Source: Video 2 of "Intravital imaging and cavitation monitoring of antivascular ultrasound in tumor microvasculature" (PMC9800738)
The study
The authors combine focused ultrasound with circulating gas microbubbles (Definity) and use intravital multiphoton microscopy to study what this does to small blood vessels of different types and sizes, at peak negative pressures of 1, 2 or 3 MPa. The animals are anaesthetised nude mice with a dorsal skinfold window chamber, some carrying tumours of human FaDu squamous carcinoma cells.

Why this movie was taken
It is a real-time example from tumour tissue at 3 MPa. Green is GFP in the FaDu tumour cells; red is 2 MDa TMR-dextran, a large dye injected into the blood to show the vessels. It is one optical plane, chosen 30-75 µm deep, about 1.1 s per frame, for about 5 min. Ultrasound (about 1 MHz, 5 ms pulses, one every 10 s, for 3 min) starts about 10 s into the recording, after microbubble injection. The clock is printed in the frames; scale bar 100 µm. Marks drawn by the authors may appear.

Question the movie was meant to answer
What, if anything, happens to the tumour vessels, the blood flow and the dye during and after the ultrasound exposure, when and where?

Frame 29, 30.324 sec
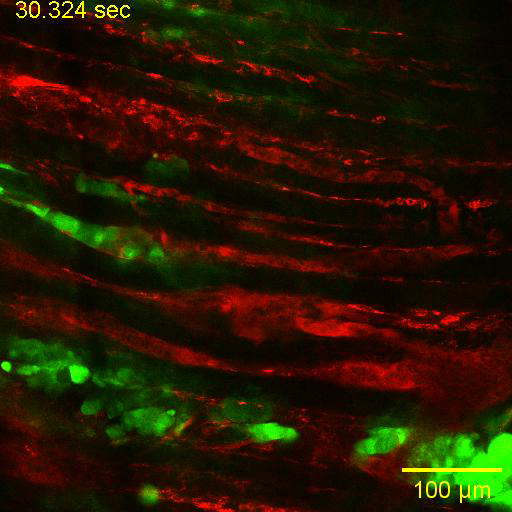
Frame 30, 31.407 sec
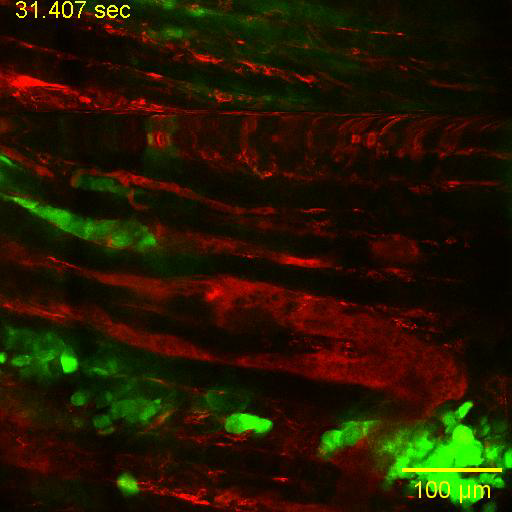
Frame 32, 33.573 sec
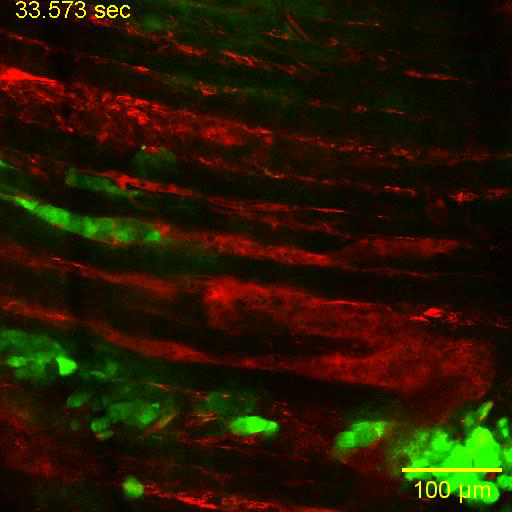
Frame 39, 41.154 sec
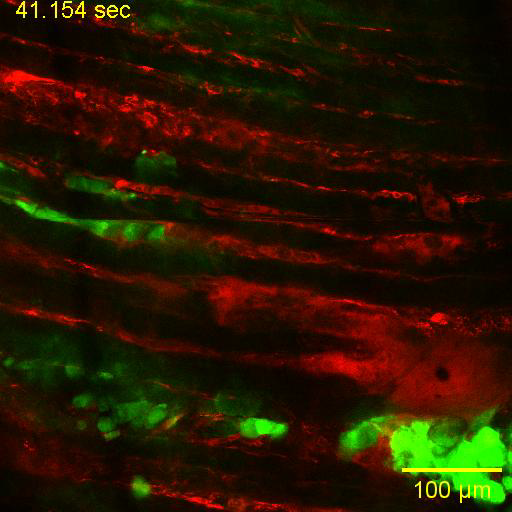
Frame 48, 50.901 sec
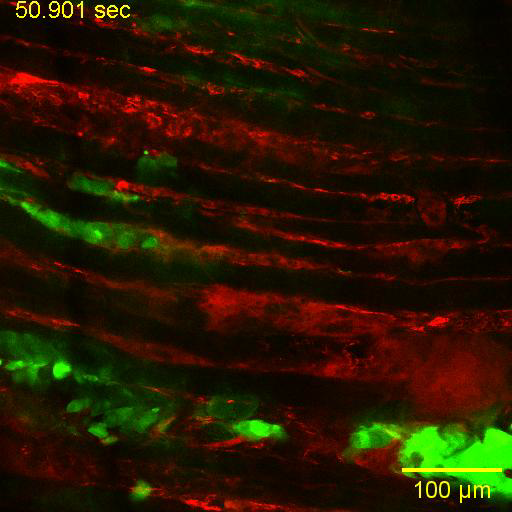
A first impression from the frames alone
Dextran fills the trunk region within a fraction of a second of the fourth pulse, then stops advancing. Seen: frame 39 has a scan break above the trunk, and the trunk region, scanned later in the same frame, is already evenly filled with dextran past its former rounded end. Frames 40-48 show no further advance. Inference from the row positions: filling took roughly 0.2-0.4 s. Established: 2 MDa dextran diffuses far too slowly to spread tens of micrometres in that time. So this is either convective ejection or mixing driven by the pulse, or a different vessel section brought into view. Abrupt filling followed by arrest would suggest a brief burst through a wall whose driving flow had already failed. The adjacent FaDu cluster changes shape too, so a plane change is a serious alternative.

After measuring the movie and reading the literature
Ultrasound pulse abruptly changes a vessel trunk's contents
Within about half a second of one ultrasound pulse, the imaged part of a wide vessel trunk changes from mottled, stalled blood to a smooth, brighter pool of dye with a short-lived round dark spot, but one optical plane cannot tell a leak from a shift of the tissue.

What cannot be tested comes first: there is one optical plane, no wall label and no depth stack, so leak and change of section cannot be separated here, and the event is one trunk after one of four clear pulse breaks.

The trunk beside the FaDu cluster does change abruptly in frame 39. The scan break is at row ~219, rows above are unshifted, and the trunk, scanned 0.23-0.45 s later, is already altered. The first reader's timing holds as an upper limit, and its edge does not advance in frames 39-48.

'Filling past its rounded end' is mostly wrong. The trunk reached the image border before any visible pulse; the rounded end followed the previous pulse. Of the frame-39 dye area, 78% was dyed in frame 38 and 97% in some earlier frame, a generous mask. Red actually fell at the far end, and whole-plane red shows no lasting gain. What changed is the appearance of the core: mottled texture, 0.117, became smooth, 0.052, and ~1.5 times brighter. Flowing blood is as smooth but half as bright, so red-cell-poor fluid is an inference.

A round, non-green void 12-13 µm across lies in the new pool and is a faint dip one frame later. A residual gas bubble is plausible, but automatic detection gave as many transient voids in the 1 MPa movie as here (six each) and none in the other 3 MPa movie. A smaller void after the first visible pulse does not fade cleanly.

The FaDu cluster changes outline with the same pulse and stays changed, and tissue below the break shifts by up to 6-7 px. Video S8 shows a smooth phase inside a vessel outline, but over 4-5 s and without brightening. Video S4 shows what an unmistakable sudden leak looks like: it starts between frames and keeps spreading. Against my reading, the pool later becomes an oval, its area is ~20% larger, and no earlier frame cleanly matches the new section. I put displacement plus rearranged contents at 50% and rupture at 35%.

The paper already reports sudden between-frame disruption with tissue motion that persists for several frames, and the S2 legend names violent deformation and disruption. The nearest outside paper opened, PMC10945333, shows bubbles leaving vessels in under a millisecond at 3 MPa and fading to a circular shadow. This is a new case of a known kind.

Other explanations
1. Wall rupture with convective ejection into a new cavity (about 35%). For: <0.45 s, smooth bright dye against the cluster, later oval, possible bubble; bubbles leave vessels within 0.5 ms at 3 MPa in the CAM model; sudden leakage is plain in Video S4, frame 14. Against: mostly already dyed; dye falls at the far end; no lasting whole-plane gain; no advance after f39, whereas the S4 leak keeps growing. A brief burst that stops would also give no advance.
2. Pure change of section, contents unchanged (about 10%). For: lasting cluster change; after the pulse the cluster resembles baseline (0.66-0.71) more than f38 did (0.45-0.49), though at search limits. Against: a void appears in the pool just after the pulse; the pool is twice as bright as baseline blood.
3. Red-cell lysis by cavitation (about 5%): would also smooth the texture; not testable here.
4. Diffusion: rejected, 2 MDa dextran cannot move tens of µm in 0.5 s (established physics).
5. Splice, saturation or display artefact: rejected; core ~110 of 255, single break line, continuous clock.

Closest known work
PMC9800738 (source; opened, passages): same event class, sudden focal disruption with lasting tissue motion. PMC10945333 (opened, passages), the nearest outside paper: CAM, 1 MHz, 5 ms, up to 3.5 MPa; at 3 MPa 79% of activated bubbles extravasate, >94% of extravasations within 1 ms (88% within 0.5 ms in the body text; the abstract says 94%); extravasated bubbles can become a 'circular shadow', put down to dissolution or leaving the plane. Same: rapid bubble-driven events and a fading round shadow. Differs: bright-field, no plasma dye, no tumour. PMC10887035 (opened, passages): multiphoton 2 MDa dextran extravasation at low pressure. PMC10405856 and PMC11798480 found, not opened. Left as new: only the sub-frame upper limit, the smooth red-cell-poor phase and the void in one tumour-side trunk.

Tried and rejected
Front advance after f39: none. Diffusion, splice and saturation: rejected. Search for an earlier frame of the new section: no clean match, but many best fits lay at the ±12 px limit, so it is inconclusive; a wider search was not run. Void detectors are not specific: the first flagged 104 main-movie frames; the transient version gave 6 in this movie and 5, 2, 0, 6 and 1 in S4, S5, S6, S7 and S8, including 6 in the 1 MPa movie and 0 in the other 3 MPa movie (S6). Only the f39 void exceeds 0.7 (0.72; next 0.68 in S7), so its depth alone is not decisive. The f22 trunk void was missed by both detectors and does not fade cleanly. The two S4 frame-14 hits look like gaps in leaking dye. Core texture rises again to 0.115-0.124 at f131-277, so the pool is not uniformly smooth to the end, though that box then includes a vertical seam. One script ran out of memory, rerun in a check. Seven further-literature searches found no matching report, titles and abstracts only.

